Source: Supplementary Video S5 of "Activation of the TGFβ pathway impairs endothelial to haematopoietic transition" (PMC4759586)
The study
The authors differentiate mouse embryonic stem cells (ESC) in culture to model EHT, the process by which endothelial cells give rise to blood progenitors. They activate or inhibit the TGFβ pathway, and separately overexpress the transcription factor Sox17, and follow the cells by time-lapse imaging, flow cytometry and gene expression.

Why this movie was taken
It is the no-doxycycline control for the Sox17 experiment. The cells come from the iSox17 ESC line, in which doxycycline induces Sox17-mCherry; here none was added. Pre-haematopoietic progenitor cells (Pre-HPC, VE-Cadherin+ CD41+) were sorted and replated on gelatin in haemogenic endothelium medium. Single-panel phase contrast (IncuCyte), no fluorescence. One image every 15 min; the legend says 48 h, but the file's 176 frames would cover about 44 h, so the exact start time is unsure. Playback is 10 frames per second. No clock or scale bar is visible in the frames shown.

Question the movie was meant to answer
Without Sox17 induction, what happens to the shape, attachment and number of the cells over the culture period?

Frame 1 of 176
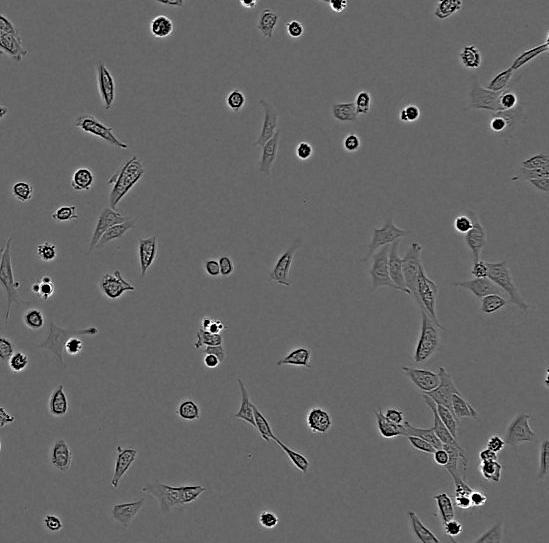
These sorted Pre-HPCs are caught midway between two identities: they still carry the endothelial junction protein VE-Cadherin but have already gained CD41, an early blood marker. In EHT generally, such cells lose their junctions and matrix adhesions, round up, detach and proliferate as blood progenitors, while Runx1 and its partners shut down the endothelial programme. Sox17 supports endothelial and arterial identity, so forcing its expression could hold cells back; without doxycycline, this culture shows what the cells do with the transgene uninduced.

The population has reattached to gelatin sparsely and is already mixed in shape. Many cells are flat and spindle-shaped or polygonal, and some touch end to end in short chains or small sheets, which suggests adhesion and possibly retained junctions. Others are compact and round, with bright phase halos showing that they stand tall on the substrate. Some of these may be moving toward a blood fate, but rounded cells could equally be dividing or not yet spread after replating. A few dark, condensed bodies surrounded by small blebs are probably dying cells, perhaps from sorting stress. Phase contrast reports shape and attachment, not marker expression, so one frame cannot separate these possibilities; whether round cells persist, multiply and move freely will.

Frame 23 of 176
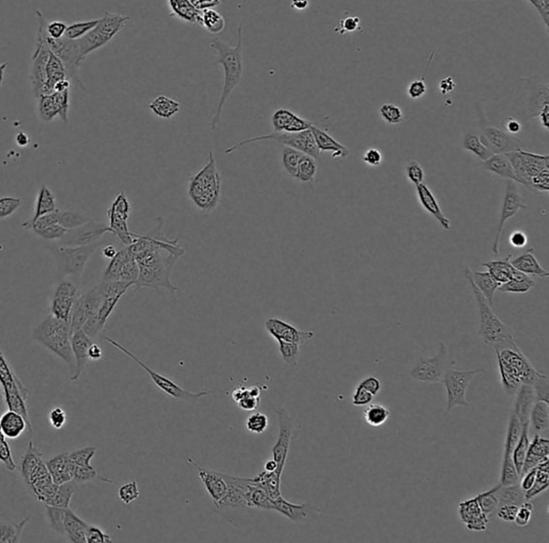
Over about 5.5 h, the uninduced Pre-HPCs mostly strengthen their hold on the gelatin and gather, rather than releasing as blood cells. Solitary round cells become fewer, while flat, angular cells join into patches, most clearly on the left, where scattered cells assemble into a loose sheet over the first few hours. The cells crawl quickly and keep swapping neighbours; retained VE-Cadherin probably helps them cohere, but phase contrast cannot show it. In mouse haemogenic endothelium generally, Runx1 first switches on adhesion and migration genes before endothelial identity is silenced (PMC4993433), so early gathering need not mean that EHT has stalled.

Rounding is reversible: in the lower right, a tall, ruffled cell flattens within 45 min and rounds up again half an hour later, and the round cell beside it then becomes a pair, probably by division. This supports the earlier caution that many round cells were simply unspread or dividing. Blebbing bodies with scattered fragments show that some death continues. Net growth is slight: cells cover about a quarter of the field at both ends of the interval. The field itself jumps sideways by a tenth of its width after half an hour, so cells appearing at the left edge then are not new.

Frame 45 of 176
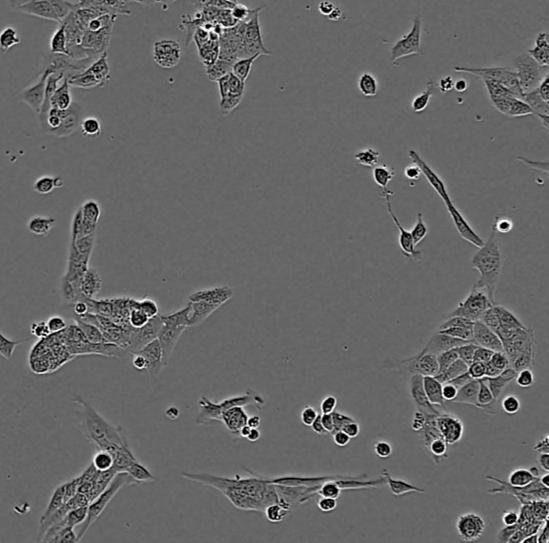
The Pre-HPCs now do two things at once: flat cells tighten into cohesive colonies while small round cells accumulate beside them. On the right, isolated thin cells first joined a loose chain, which drew together mainly in the last two hours or so into a cobblestone-like island of small polygonal cells. The left sheet also narrowed into thick, smooth-edged cords. Such compaction probably reflects adhesion and actomyosin tension across shared borders, consistent with retained endothelial character, though phase contrast cannot identify the junctions.

Round, bright-edged cells now sit on or around most colonies, and division supplies some of them. Under the spindle-shaped colony at the bottom, one large round cell becomes two smaller touching cells within 15 minutes. In the lower centre, a round cell in an isolated trio does the same, and the group reaches about seven small, mostly round cells half an hour after it was three. Some rounding is therefore mitotic, and this first hint of a blood-like population, which qualifies the earlier emphasis on attachment, has to be read with that in mind. A granular, blebbing cell that later disappears probably died.

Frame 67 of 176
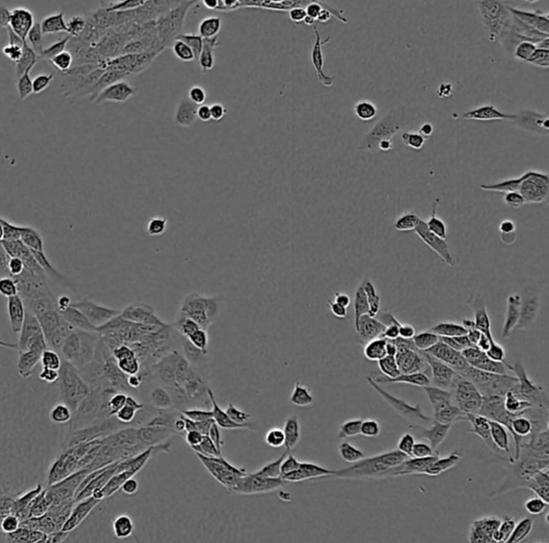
The Pre-HPCs are growing and spreading as adherent sheets, but their colonies stay fluid. The left cords flatten and broaden over about three hours into a thin sheet that merges with the cells below. The spindle-shaped chain at the bottom touches this sheet early, lets go, then links to it again by the end. The compact island on the right loosens within about an hour and rebuilds as a larger, more irregular patch. Compaction was therefore a passing state, probably reflecting shifts between contractile tension at cell borders and crawling on gelatin. Cells cover more of the field, from about 35 to 42 percent, and division contributes: on the right colony one large round cell becomes two within 15 minutes, and both then flatten.

Round, bright cells remain a minority on and beside the sheets. About ten crowd onto the right colony, then most flatten or disperse within 15 minutes, leaving a dark granular remnant that probably died, so this was not stable release. The small round cells at lower centre also elongated and regrouped, so my earlier hint of a blood-like population was premature: they may be loosely adherent intermediates, though phase contrast cannot establish their identity.

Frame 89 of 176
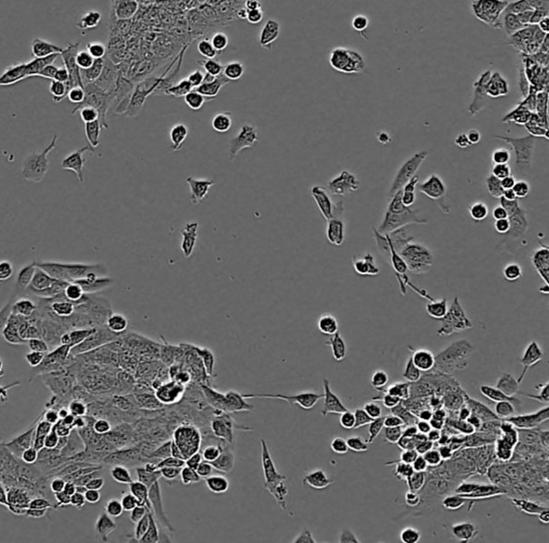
The uninduced Pre-HPCs are now sorting into two behaviours: some flatten into broad, thin sheets, while many more stay small, round and weakly spread on top of or beside them. On the right colony, a string of round cells seen early in the interval soon disperses, but later ones line up and then gather into a tight cluster of a few dozen over roughly two hours. That is too fast for division alone, so crawling together and rounding of nearby cells probably contribute. Similar groups form on the left and upper sheets.

Because round cells are now numerous and recur at several colonies, the blood-like interpretation I called premature at frame 67 regains support. In EHT generally, falling matrix adhesion and junctional tension produce this shape, but CD41 or Runx1 cannot be read here. The cord bridging the two lower colonies breaks up midway, and single motile cells enter the empty centre, so cohesion is loosening locally. Most round cells still cluster on the sheets, so full release is not established.

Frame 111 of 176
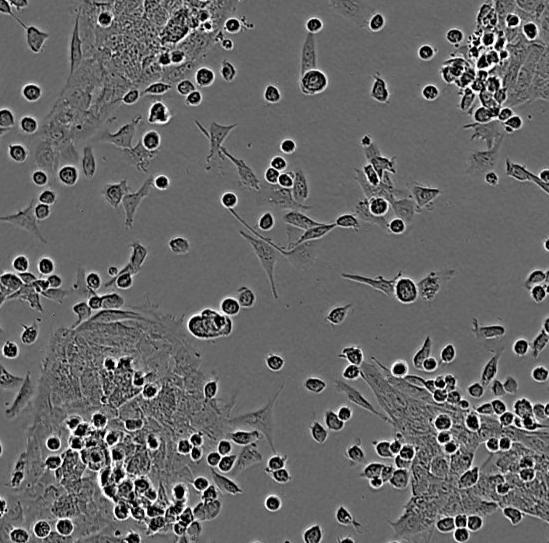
The uninduced Pre-HPC culture is separating into a thin adherent layer and a growing population of small, round, weakly attached cells that move over and away from it. The left sheet flattens until many cell borders are hard to see. Round cells on it, at first in small scattered groups, form a dense patch within about two hours and a cluster of several dozen by four. On the right colony, the tight cluster loosens and regroups for nearly three hours, then scatters and leaves broad flat cells more exposed, so that clustering was temporary. Another dense cluster builds at upper right.

Round cells are now also scattered singly and in small groups across the formerly empty centre, alongside long-processed crawling cells; their number there roughly doubles, mostly in the last two hours. Their persistence and spread fit blood-like progenitors losing matrix adhesion better than mitotic rounding alone. Division probably adds to their number, with migration and rounding of flat cells contributing. The flat layer may be endothelial or mesenchymal-like; phase contrast cannot tell. Round cells have dispersed beyond the sheets, but true floating release is still unproven.

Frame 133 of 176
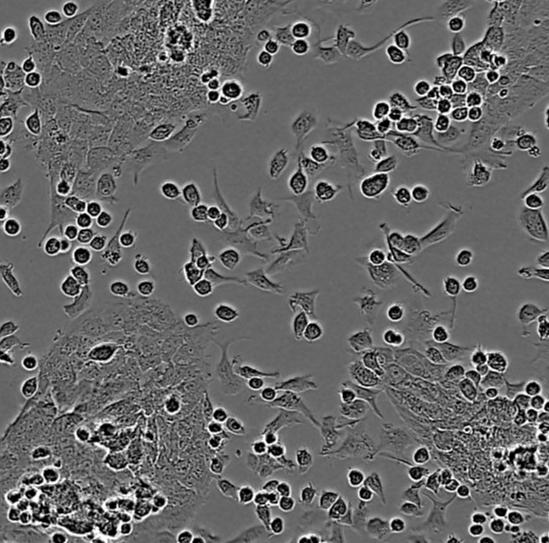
The uninduced Pre-HPC culture keeps its two compartments, but round cells shift from the sheets toward their margins and the open gelatin. On the lower-left sheet, the scattered round cells thin out over about 5.5 h while the main cluster packs into a dense mass at the sheet's lower end. The exposed flat cells show broad polygonal outlines, and the upper-left sheet extends downward. Low contractility and strong spreading on gelatin probably keep this layer thin.

The upper-right cluster tightens within two hours, breaks up, regroups, then strings out along the sheet edge, so round cells cohere only loosely and stay motile. The centre now holds more round cells, many in pairs or small groups that could be recent divisions or chance contacts. Thin, ragged crawling cells increase there too, so frame 111's two-way separation was too clean: intermediate or reversible shapes persist. The round population fits blood-like progenitors, but neither identity nor free floating is shown.

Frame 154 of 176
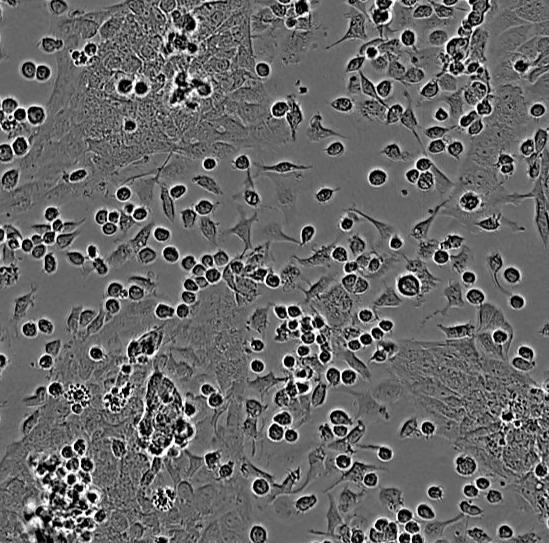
The uninduced Pre-HPCs keep adding small, round, weakly spread cells, which now populate most of the formerly open centre among crawling, long-processed cells. The upper-right cluster loosens into separate round and angular cells, while about two dozen round cells gather between the lower sheets within the last hour or so. Migration clearly redistributes them, and proliferation probably helps raise their number.

The flat layer is still restless. The lower-right sheet sends a tapered extension that meets the lower-left sheet within an hour, then the link is lost over the next two or so. Within the lower-left sheet, a raised patch loosens, then rebuilds as a thick, sharp-edged mound, probably by local contraction plus round cells piling on. This qualifies my suggestion of low contractility there.

Several cells late in the interval are mulberry-like clusters of granules, probably apoptotic fragmentation, so death accompanies expansion. The lower-left mass narrows into discrete, stacked round cells: weak attachment, but not proof of floating release or blood identity.

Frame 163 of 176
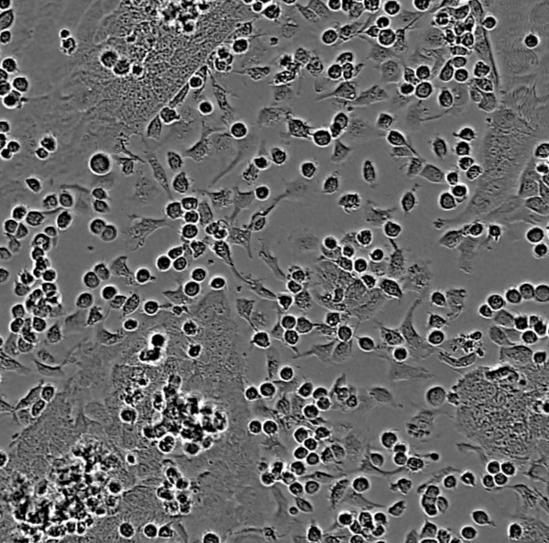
The uninduced Pre-HPCs are losing adherent ground as flat sheets contract and round cells occupy more of the open gelatin. Over about an hour and a half, the lower-right sheet draws its broad, tapering front into a compact, rounded patch. Late in the interval, the upper-left sheet pulls back to a straight, taut edge with cells strung along it. Actomyosin tension probably outcompetes matrix adhesion here, though earlier sheets re-spread after similar retreats.

The lower-left mound frays into two spikes within about an hour and a quarter, then collapses into a grape-like cluster of round cells. Its own cells may be losing cohesion and rounding up, or cells piled on it may simply be exposed. Either fits EHT-like weakening of adhesion, but a toxic or dying core could look similar. Beside it, the mulberry-like bodies mingle with small round forms, then fade to scattered granules, which favours apoptosis for at least some. Round cells regroup quickly throughout, so net proliferation remains unproven.

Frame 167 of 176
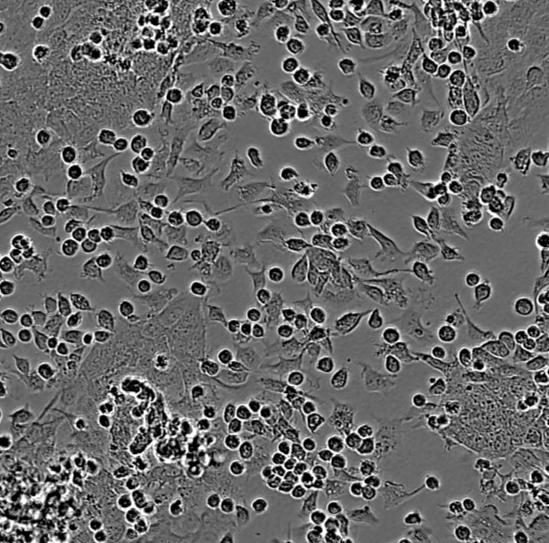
The round cells are regrouping on the gelatin faster than they could divide. Between the lower sheets, scattered cells and short chains form two tight clusters within 45 minutes, then join into a loose carpet of a few dozen, so migration and weak cell-to-cell adhesion probably drive it. Above the lower-left sheet, a row of mostly round cells bunches up, then many become angular or teardrop-shaped within about 15 to 30 minutes. Roundness here therefore reflects weak, switchable adhesion and does not by itself mark completed EHT.

On that sheet, the grape-like cluster gains fine strands toward a bright pair nearby, and by the end a thick, arched ridge joins them. So the collapse I described at frame 163 was partly reversed, probably by renewed contraction and cell piling. The upper-left sheet keeps its taut edge for most of the hour, with round cells gathering along it, and only at the end does that edge blur. The lower-right patch changes outline but its front stays in place: the whole field jumps by about two round-cell widths in the last 15 minutes, which brings more of the patch into view without any re-spreading. Net growth cannot be judged over an hour.

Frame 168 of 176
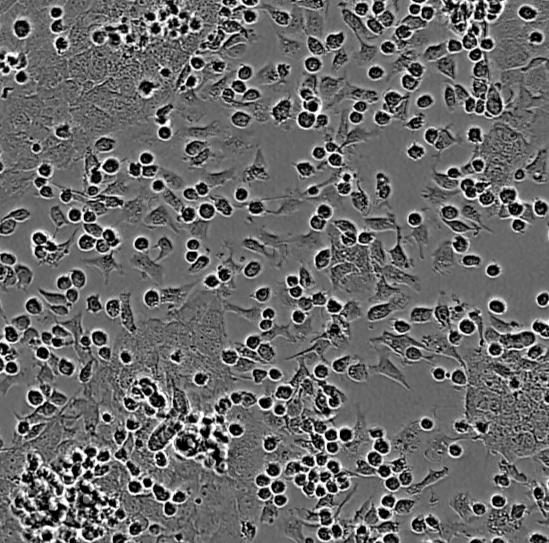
The contacts within the contracted mound on the lower-left sheet prove short-lived: within 15 minutes, the arched ridge linking it to the bright pair breaks. Four or five rounded cells remain in a tight clump at its upper end, a flatter spindle-shaped cell lies in the gap, and a smooth, elongated cell stays against the mound. Tension in the ridge probably exceeded its weak cell-to-cell adhesion, or piled-up cells simply crawled apart. The reassembly I described at frame 167 was therefore brief.

Above this sheet, the angular and teardrop-shaped cells regroup, with several now round beside newly elongated neighbours, again showing switchable adhesion. The rosette between the lower sheets largely holds together, so some round-cell contacts outlast others. The lower-right patch straightens its free edge into a nearly vertical front, with little net advance or retreat. One ragged cell on the lower-left sheet shrinks, possibly dying. The whole field shifts back by about one and a half round-cell widths, so shared displacement is not migration, and cells newly in view are not growth.

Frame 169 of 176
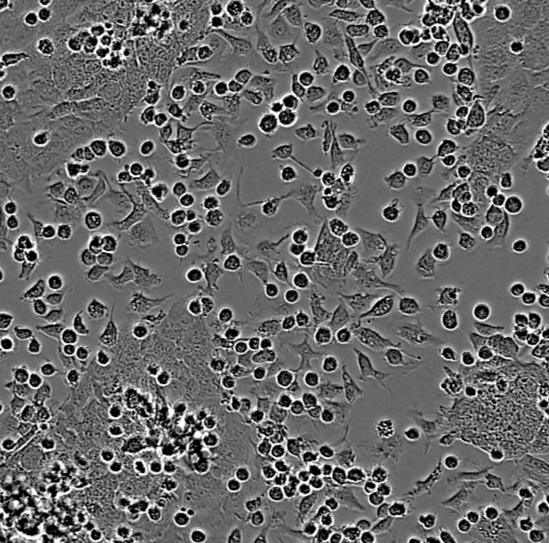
The contracted mound on the lower-left sheet keeps falling apart into individually rounded cells. Within 15 minutes, its bulk opens into a ragged, spread-out cluster with round cells around its margin and a row of them below. The clump at its upper end turns irregular and granular, and the smooth, elongated cell can no longer be picked out. Weak adhesion among piled-up cells could explain this, but some dark, ragged remnants may be dying.

The lower-right patch holds its ground while its lower border draws taut, leaving fine strands at its left margin that resemble retraction fibres; tension and matrix adhesion seem nearly balanced there. Between the lower sheets, the rosette I called relatively lasting opens into a looser, curved band, while round cells on the upper-left sheet pack more closely. A mulberry-like body beside the lower-right patch is probably apoptotic. The field jumps sideways again by about one cell width, so only changes in grouping count as movement. Rearrangement, not measurable growth, dominates this interval.

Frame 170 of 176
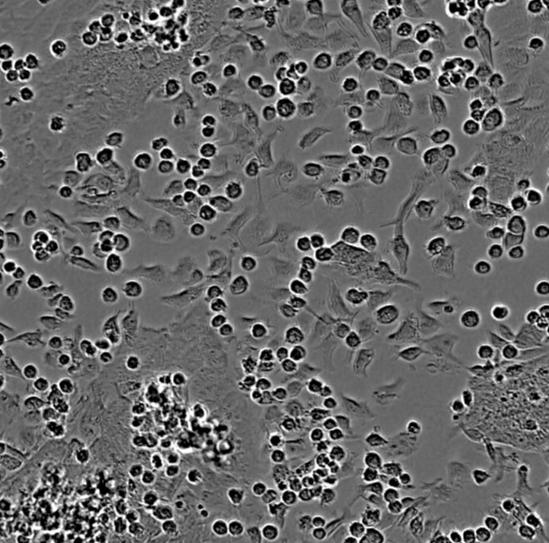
The round cells keep exchanging partners, now forming short chains as well as clumps. Within 15 minutes, four line up along the upper margin of the lower-left sheet, and another string runs down from the flat cells in the centre. Between the lower sheets, the curved band opens further into an arc, while near the upper-right sheet, cells draw into a tight rosette. Such rapid regrouping favours crawling with weak, switchable adhesion over division.

The contracted mound remains a loose pile: more discrete round cells border it, while out-of-focus bright bodies at its lower end suggest cells stacked high, perhaps with dying material. The lower-right patch has a taut upper edge, but its front has not advanced; its texture softens along with the rest of the field, which points to a focus change and not to re-spreading. The mulberry-like body beside it is no longer evident, consistent with fragmentation or drifting away. Neither net growth nor floating release is established.

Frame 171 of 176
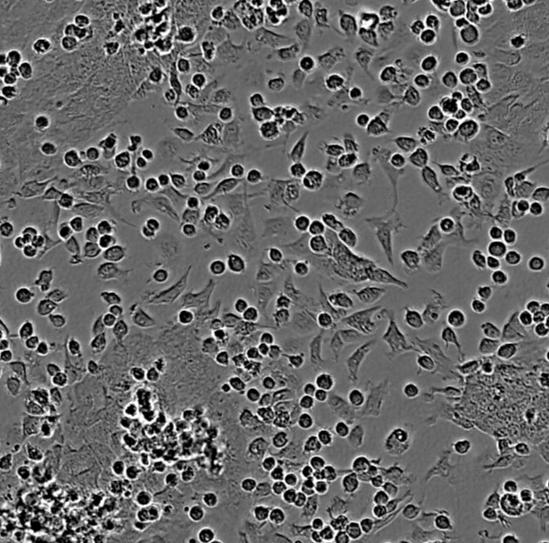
The contracted mound on the lower-left sheet pulls itself together again, so its breakup into individual cells is not steady. Within 15 minutes, the loose pile draws into a more continuous mass with a bright-rimmed clump at its upper end, though separate round cells still border it. Renewed cell-to-cell adhesion and contraction probably drive this, while dark, granular material suggests some dying cells remain inside.

The short chains I described at frame 170 have already broken up: round cells along that sheet's upper margin separate into pairs and singles beside stretched, flat cells. In the centre, the thick raised strip narrows into a tapered bundle, suggesting local contraction. The lower-right patch keeps a taut upper edge, and thin, ragged strands trail from its left margin, more like lingering matrix attachments than a new spreading front. One enlarged round cell between the lower sheets and this patch holds a dark inclusion with a bright, refractile core; it could be vacuolated, dying or engulfing debris. Reversible contacts again outweigh any measurable growth.

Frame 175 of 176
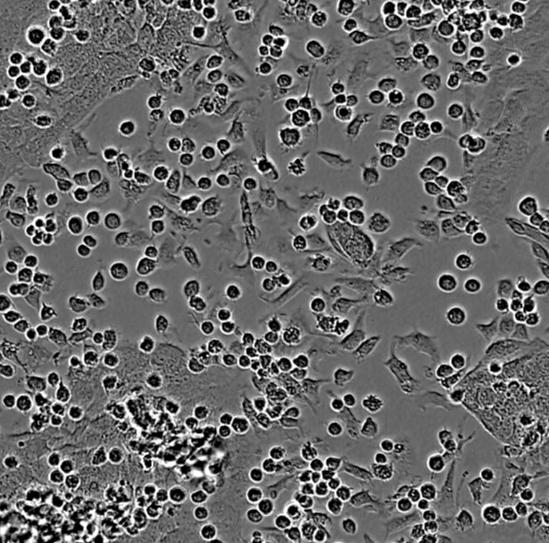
Contraction now dominates the adherent cells: over this hour the raised strip in the centre shortens stepwise from a tapered bundle into a smooth, compact oval, while round cells cap its upper end. Actomyosin tension across cohesive cells, with adhesion giving way at the tapered tip, probably drives this. The lower-right patch likewise pulls its ragged margin into straight, taut edges meeting at a pointed corner, a change of shape more than of position. The upper-left sheet also regains a sharp, concave edge beside bare gelatin.

The mound on the lower-left sheet first stretches obliquely, its lower end rising out of focus, then is more compact again by the end; cells stacked high and dying material both remain possible. Beside that sheet, round and angular cells gather into a dense band, while a neat foursome formed late separates within 15 minutes. Round cells remain abundant and weakly adhesive, consistent with blood-like progenitors, but still exchanging partners too fast to reveal net division.

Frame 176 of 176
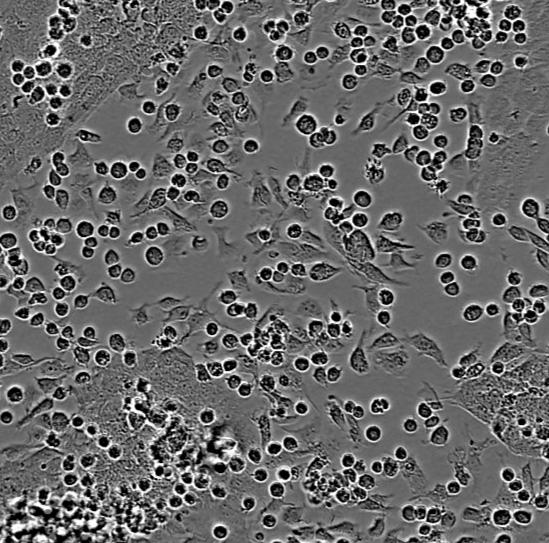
By the end of the movie, the uninduced Pre-HPCs still combine contracting adherent sheets with many weakly attached round cells, and their contractions remain reversible. Within 15 minutes, the compact oval in the centre narrows and regains a long tapered tail, so the shortening I stressed at frame 175 did not last; renewed spreading, or a neighbouring cell aligning with it, could explain this. The lower-right patch keeps its straight edges and pointed corner, with fine strands that probably mark lingering matrix attachments. On the lower-left sheet, the mound breaks into separate rounded cells, a granular clump and an out-of-focus bright body, probably stacked or dying cells.

Between the lower sheets, round cells tighten into two dense, coarse-textured clusters, too fast for division alone. Across the whole movie, without Sox17 induction, round, weakly adherent cells have become abundant beside persistent flat layers. This fits blood-like progenitor formation, but marker identity, floating release and the share due to proliferation remain unproven.

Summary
Pre-HPCs are partway through EHT: the balance of matrix grip, junctional adhesion and actomyosin tension sets whether they spread or round up. In other work, Runx1 first promotes adhesion and migration, then induces Gfi1 and Gfi1b, which silence the endothelial programme and give round, non-adherent cells (PMC4993433). At 0 h, sparse spindle-shaped, polygonal and round cells have attached to gelatin. By 5.5–11 h they gather into sheets and compact colonies, and many early round cells probably spread. Sheets grow through 16.5 h, and their shapes stay fluid. From about 18–22 h, small round cells become numerous on and beside the sheets, then by 27.5–38 h spread across open gelatin among crawling, long-processed cells. From 38 to 43.75 h, sheets contract or reshape, mounds build and fray, and round cells swap partners within 15 minutes. Some granular, fragmenting cells probably die. The culture ends far denser, with round cells dominating by number beside persistent flat layers. This fits blood progenitor formation from some cells. Early on, single round cells become pairs within 15 minutes (frames 40–41, 43–44 and 62–63), so division supplies at least some of the growth.

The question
Without Sox17 induction, the cells first attach and spread, then a growing share become small, round and weakly adherent, while other cells remain as flat sheets. Cell number rises strongly: an approximate count of compact, bright-edged cells goes from about 45 at frame 1 to 100 at frame 45, 240 at frame 89 and 600 at frame 176, and cells cover 25 percent of the field at the start and about 90 percent at the end. The counts include some debris and miss flat cells. A field-wide rise this large requires proliferation in all likelihood; brief field shifts are far too small to produce it, though migration prevents a measured rate. The answer is clear for shape and number, weaker for attachment. Frame 1 shows the start, frame 89 round cells clustering on sheets, and frames 163–176 their wide dispersal. Floating release and blood identity are not shown. In the companion movie with doxycycline, flat cells join into a broad sheet covering over half the field, with few round cells apart from granular debris. One field each suggests that Sox17 blocks the round-cell output but leaves sheet formation possible, in line with Sox17 repressing Runx1 and Gata2 in embryonic aortic endothelium (PMC4519987).

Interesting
Round cells repeatedly cluster on flat sheets before appearing in open gelatin (frames 89–133). The sheets could produce them, or simply hold migrating cells. Clustering is clear; origin is uncertain. Sparse labelling with lineage tracking, plus CD41 and VE-Cadherin live staining, would distinguish these.

Thin flat sheets persist to the end, and some contract and re-spread over a few hours. They may be cells that kept an endothelial fate or became mesenchymal or smooth-muscle-like, perhaps through TGFβ signalling. The reversible contraction is fairly certain; the fate is a guess. VE-Cadherin, αSMA and Runx1 staining, with blebbistatin and TGFβ inhibitor treatment, would test this.

Late round cells differ in size, with scattered large ones among many small ones (frames 163 and 176). The large cells could be mitotic, since the early dividing cells were also large and round, or megakaryocyte-like or macrophage-like. The size difference is clear, but its meaning is unknown. DNA content, phospho-histone H3, CD42b and F4/80 staining, linked to single-cell tracks, would separate these possibilities.

